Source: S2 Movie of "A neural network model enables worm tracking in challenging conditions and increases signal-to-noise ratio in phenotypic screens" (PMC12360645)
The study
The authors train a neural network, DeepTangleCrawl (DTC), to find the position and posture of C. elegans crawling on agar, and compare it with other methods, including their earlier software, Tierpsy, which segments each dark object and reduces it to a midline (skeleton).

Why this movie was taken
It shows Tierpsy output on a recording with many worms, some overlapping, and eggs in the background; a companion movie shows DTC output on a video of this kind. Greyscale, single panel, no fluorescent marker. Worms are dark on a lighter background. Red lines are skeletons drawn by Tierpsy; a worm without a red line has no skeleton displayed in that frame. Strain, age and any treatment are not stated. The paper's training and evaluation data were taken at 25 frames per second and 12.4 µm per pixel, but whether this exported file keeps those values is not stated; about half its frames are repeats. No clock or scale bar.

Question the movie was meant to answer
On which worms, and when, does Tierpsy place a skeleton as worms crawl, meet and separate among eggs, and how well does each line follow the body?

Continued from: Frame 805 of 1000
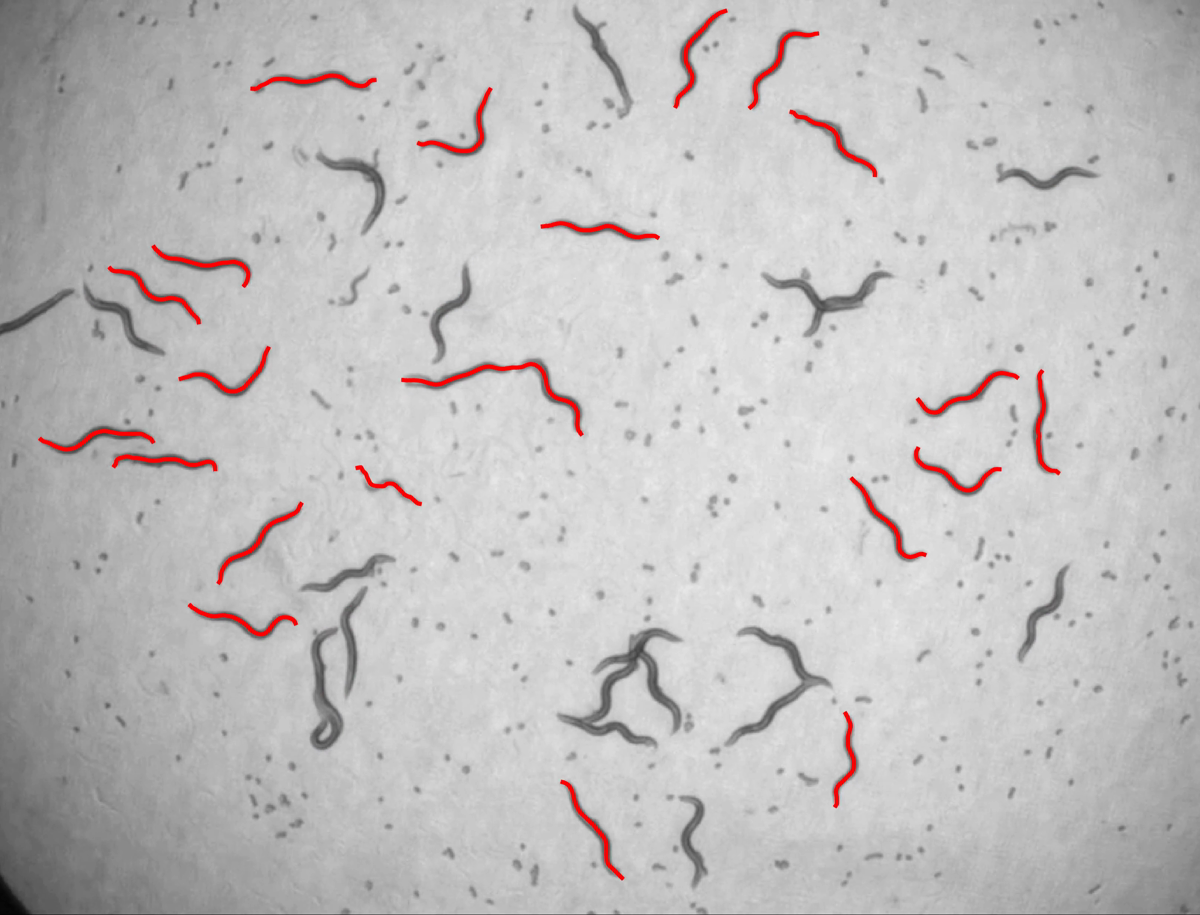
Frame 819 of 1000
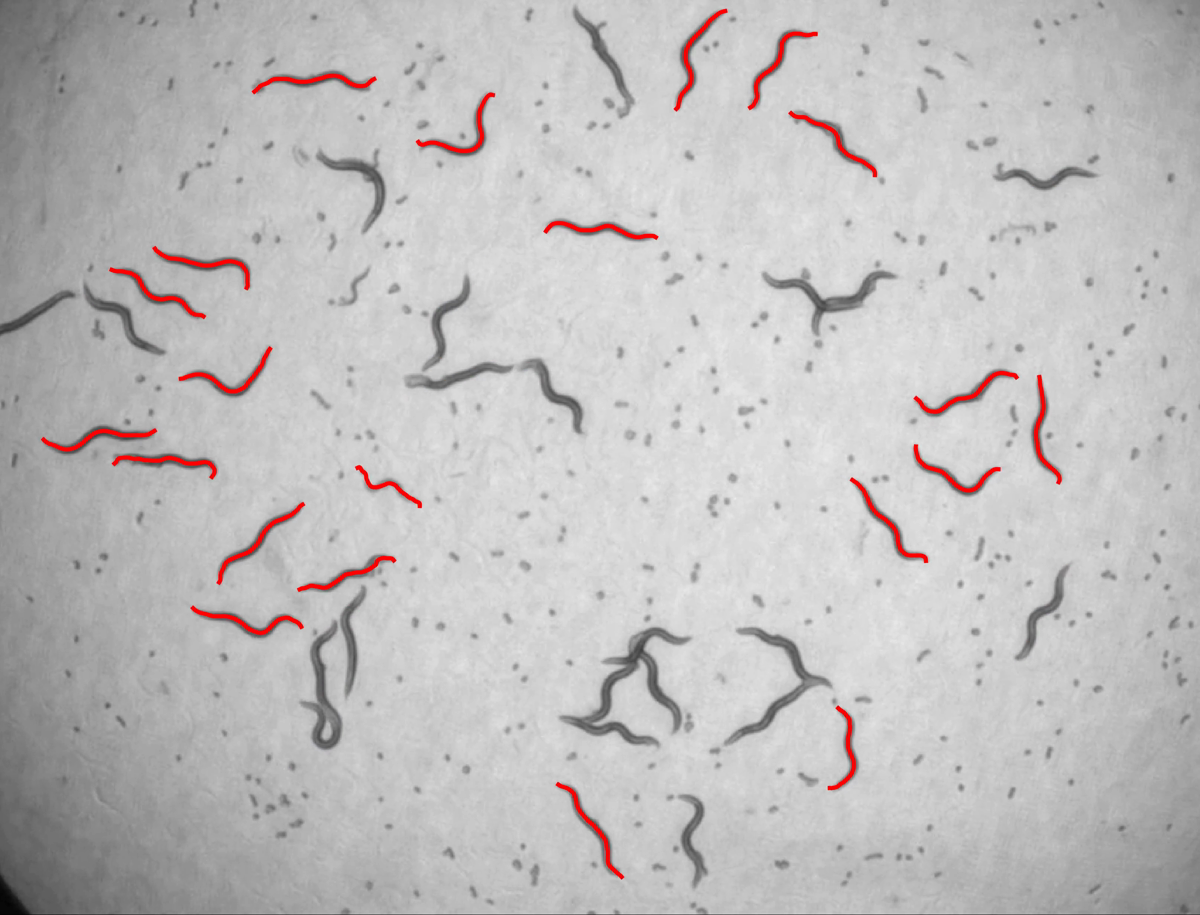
Axial crawling brings a third worm up to the end-to-end pair left of centre, and all three animals lose their skeletons. The approaching worm first regains its line, then loses it as its tip nears the left worm's outer end, and the double-length skeleton disappears shortly after. The delay suggests that a side branch finally spoiled an outline Tierpsy had accepted as one animal. The uncovered bodies show two tapered tips nearly meeting, further evidence that the long line joined two worms. The left worm's outer end looks broad and blunt only because it lies in the pale object noted earlier, which has not moved.

At the lower left, the looped end keeps bending until its tip slips past the animal lying against it and protrudes on the far side, favouring active sliding through the loop over a held coil. Whether the tip also crosses its own trailing part cannot be resolved where the two bodies overlap. A neighbour gains a line almost in place.

Near the V-shaped pair, a solitary worm slides toward it and curves, its line following. The nearly still far-right worm gains and loses a line, again pointing to segmentation. The four-ended crossing persists.

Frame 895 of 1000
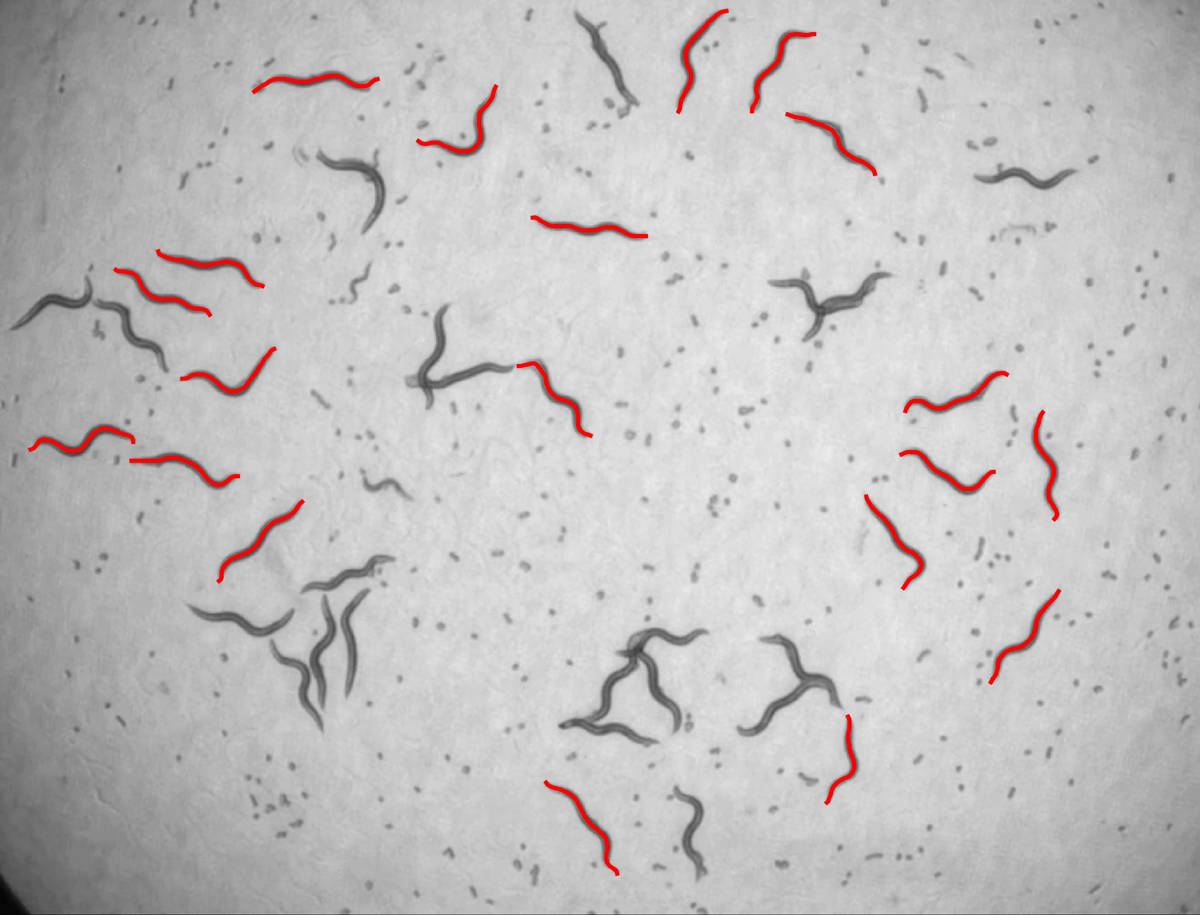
At the lower left, the looped worm completes its turn: the emerging tip leads up alongside its partner, the rest follows through the shrinking loop, and the worm lies nearly straight beside that second animal, heading back roughly the way it came. This resembles an omega turn, known from other work to reorient worms (PMC5030097), though its head is not identified. The two bodies now visible support the reading of the over-long skeleton as two overlapping worms. Tierpsy gives neither a line, so the turn goes unrecorded.

The left neighbour bends its near end toward this group and loses its line, regaining it only for some twenty frames.

Left of centre, the approaching worm slides tip-first over the left animal of the pair until its tip protrudes beyond, while the right animal eases away and regains its own line. In the V-shaped pair, one worm slides past the junction, also unlined. The left-margin worm crawls fully into view beside a neighbour without gaining a line, while the pale small worm loses its line almost in place. The four-ended crossing persists.

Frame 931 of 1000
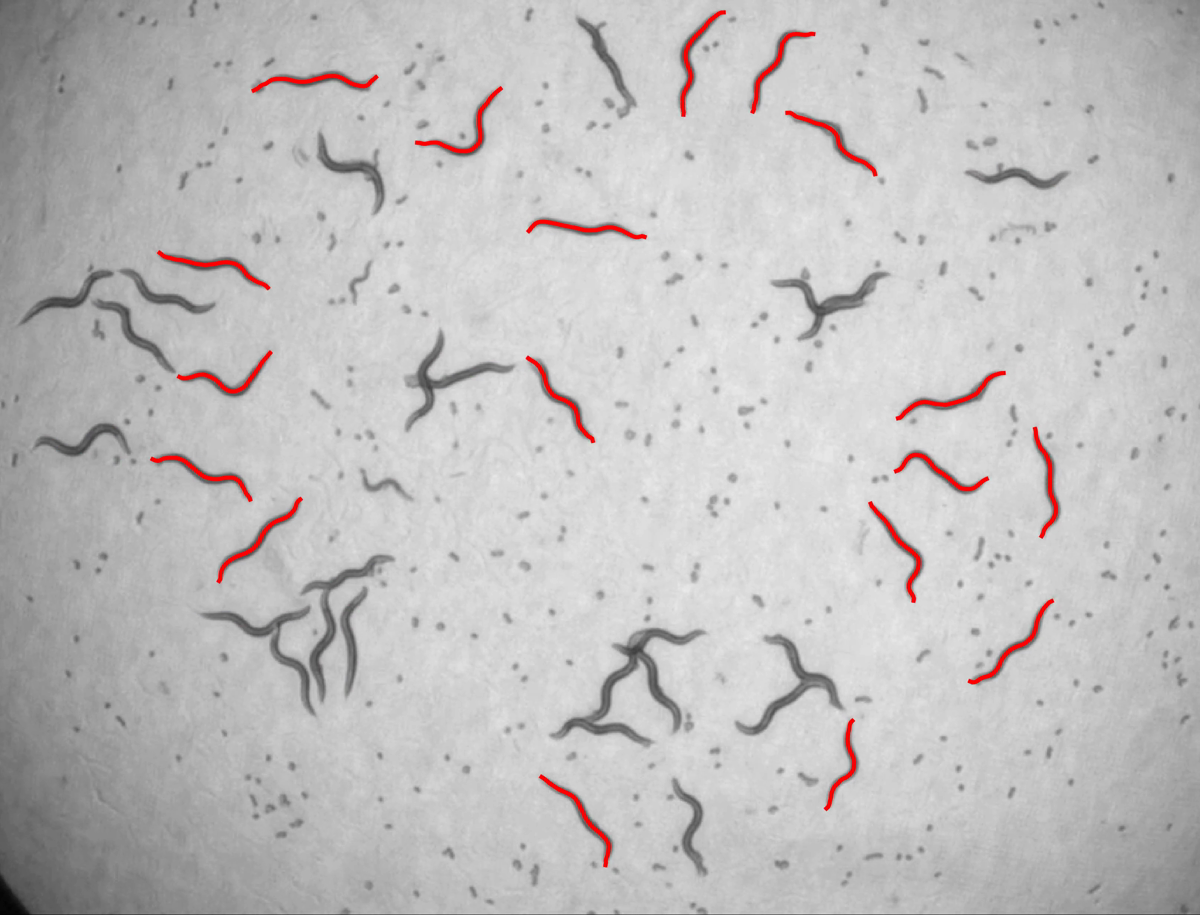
Axial crawling is building a larger chain at the lower left. The worm that completed its turn keeps travelling in its new direction until its leading tip meets the neighbour sliding in from the side, while its partner's tip reaches the worm lying across the top. Continued progress along the new heading strengthens the reorientation reading, but none of these animals has a line.

Farther up the left side, an unlined worm swings its hooked end toward a lined neighbour. The neighbour's line drops when their tips are within a body width but still visibly apart, so a merged outline is possible but contact is not needed. Below them, one worm loses its line early and stays unlined even as its neighbour slides away, still tracked; contact alone cannot explain that gap.

Left of centre, the crossing worm keeps the same heading and slides farther over the left animal of the pair, turning a short protrusion into a clear cross, untracked. At the right, solitary worms slide along their axes with lines following. The four-ended crossing persists.

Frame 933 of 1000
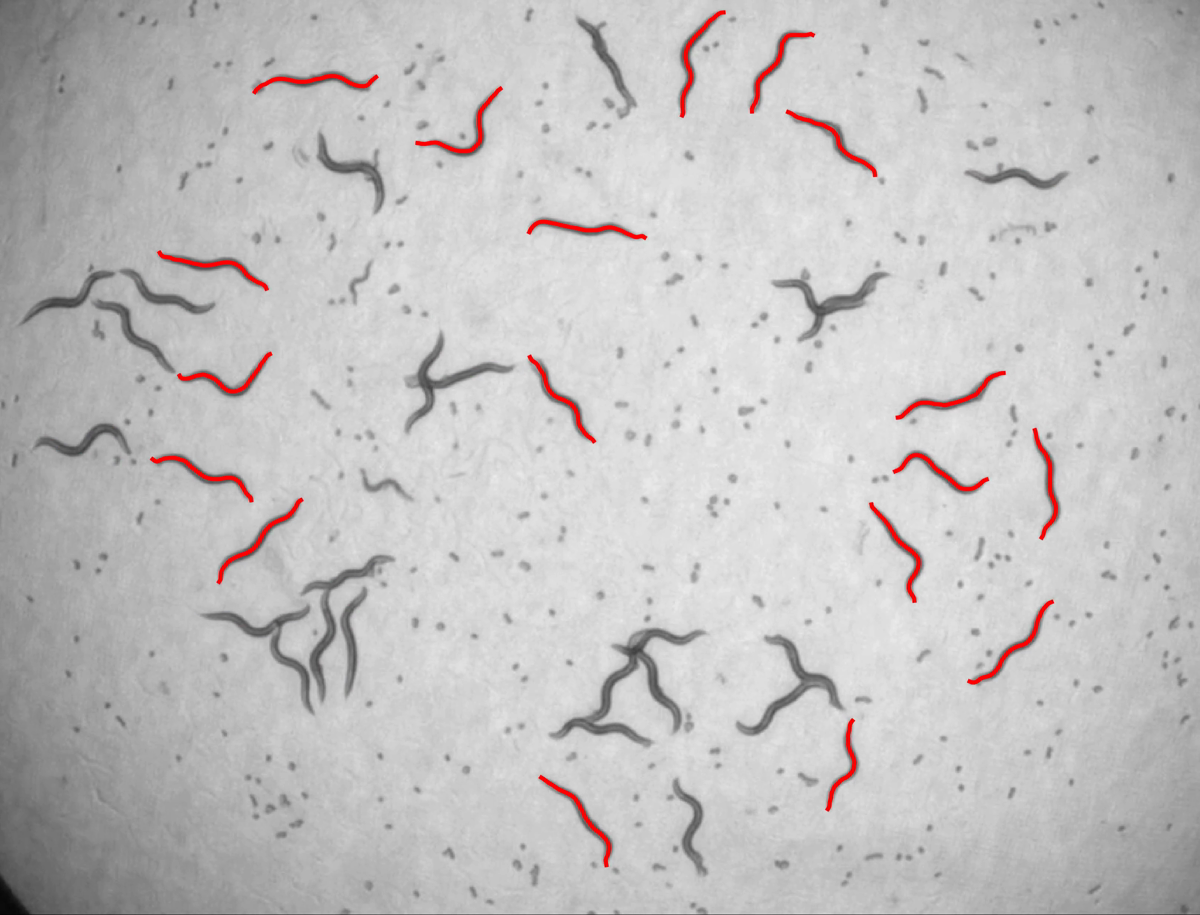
The worms barely move over these two frames. A few solitary crawlers, such as the one beside the cross left of centre, slide slightly along their axes with their lines following. The lower-left chain, the cross, the lower-middle tangles and the four-ended crossing all keep their contacts, and the same animals have or lack skeletons as before.

The stillness shows how fine the boundary between tracked and untracked can be. At the left, a lined worm's tip lies almost against an unlined neighbour, yet its line neither drops nor extends into that body, so Tierpsy probably still resolves the narrow gap. Just above, two unlined worms face each other tip to tip, again across a thin gap. Near-contact alone therefore does not predict the outcome.

The upper-right and bottom worms remain unlined without visible contact with another worm, so their gaps still cannot be explained by crowding.

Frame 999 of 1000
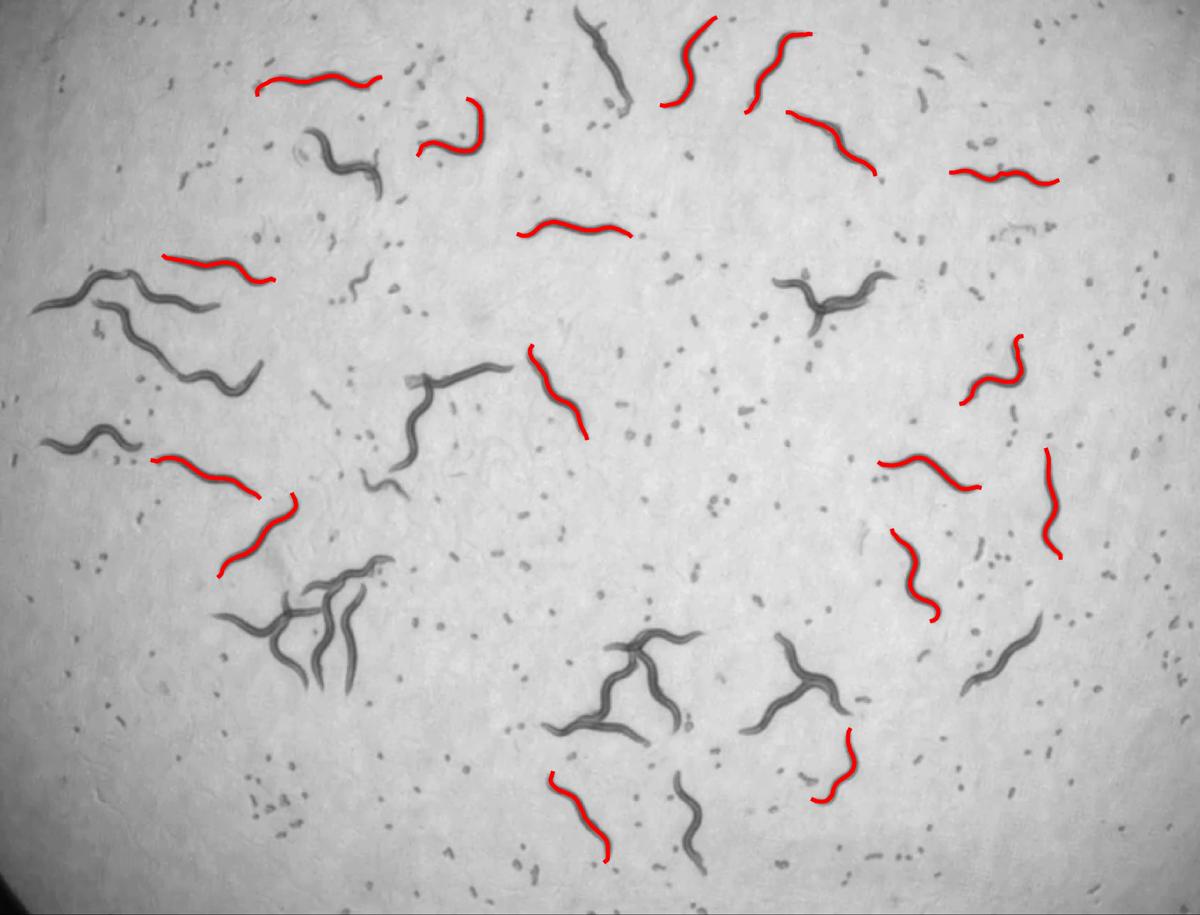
Worms are sliding along their own axes into and out of contact. Left of centre, the crossing worm keeps the heading it arrived with: its leading tip moves on beyond the animal beneath while its trailing end draws down to the contact, reducing the cross to a corner. It has slid most of its length over another worm without backing up. Nose touch can trigger reversal in other work (PMC2729924), so either this end-on contact did not act as an aversive touch or the response was suppressed; the head is not identified, and no line records the passage.

At the left, a tracked worm loses its line early, just before its tip closes onto its neighbour. The pair above also joins tip to tip, yet neither smooth chain gets a double-length line, so my rule that smooth merged outlines are accepted is not reliable. At the lower left, sliding bodies cross further, untracked.

Solitary worms at the right, top and near the V-shaped pair bend their ends sharply with lines following. The lower-right worm loses its line alone, while the upper-right worm gains one after a small slide. The four-ended crossing's lower arm shortens again, suggesting continued hidden movement.

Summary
*C. elegans* crawl by passing dorsal–ventral muscle bends along the body, pushing the agar backward; this mechanism is known, and the sliding S-shaped bodies fit it. Real times are uncertain (repeated frames, no clock), so I give frame numbers. Activity varied: some worms travelled about two-thirds of a body length (right, 457–569), while others barely moved. At least two worms turned through a tight loop. One above the centre curled onto itself by 345, slid the curled end along its own body and opened by 569; another at the lower left looped by 805, slid past its partner at 819 and emerged by 895 on a nearly reversed heading. Crawling made and broke contacts: left-hand pairs parted, a pair at the right came almost together by 653 and drew apart by 757, one worm crawled through a lower-middle pair and out the far side (321–701), another slid over a neighbour left of centre (819–999), and a lower-left chain built up from 895 to 999. The four-ended crossing and lower-middle groups persisted throughout, with bodies still sliding within them. Tierpsy recorded solitary crawling best and missed most movement in contact.

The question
The movie answers this partly. Most separate worms carry lines that follow their bodies closely, including through strong bends (355, 999), and eggs alone were not seen to gain lines. Branched, crossing or looped outlines mostly have none (1, 355, 805, 999). Approach often removes lines and separation often restores them, but many losses come while a gap of half to nearly one body width still shows (289, 627–635, 797), so visible contact is not required. Some merged pairs receive one false line: about 1.9 worm lengths at 1 and 805, 1.8 at 653, and an edge-cut one at the bottom until 155. Yet smooth chains at 999 have none. Solitary worms also lose lines, and the pale small worm's is jagged. One blunt, flickering end is a worm lying in a fixed pale object. The companion DeepTangleCrawl movie is the same recording, and there the bottom pair, the four-ended crossing and the lower-left pair carry two lines each, supporting the two-animal readings. Causes remain partly unclear because the segmentation is not shown, and without manual outlines accuracy cannot be measured.

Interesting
1. Some groups persist while their members move. The four-ended crossing and V-shaped pair change shape yet stay together (1–999), and one end in the left-hand lower-middle group slides out, back and out again (443–805). This could mean attraction, mating or a shared food patch, or merely slow worms. I am confident of persistence, not cause. Test with sexed, single-strain worms, with and without food, against a chance-encounter model.

2. Two worms turn through a tight loop (229–569, 757–895). The first slides with one end in front, then leaves with the other leading, its strands pressed together but not crossed, which matches an omega turn better than the over-crossing "delta" turn (PMC5030097). The second overlaps its partner, so self-crossing cannot be judged. Head identity is unknown in both. Test with higher-resolution, head-marked tracking, measuring the heading change.

3. Two worms crawl across others without turning back (321–701, 819–999). Reversal is a known response to nose touch (PMC2729924), so contact with another worm may be a weak or habituated stimulus, or the leading end may not be the head. The unbroken heading is clear; the reason is a guess. Test by comparing reversal rates after contact and when alone, in wild-type and touch-defective *mec-4* worms; *mec-4* tests gentle body touch (PMC7010410), so nose-touch mutants are also needed.

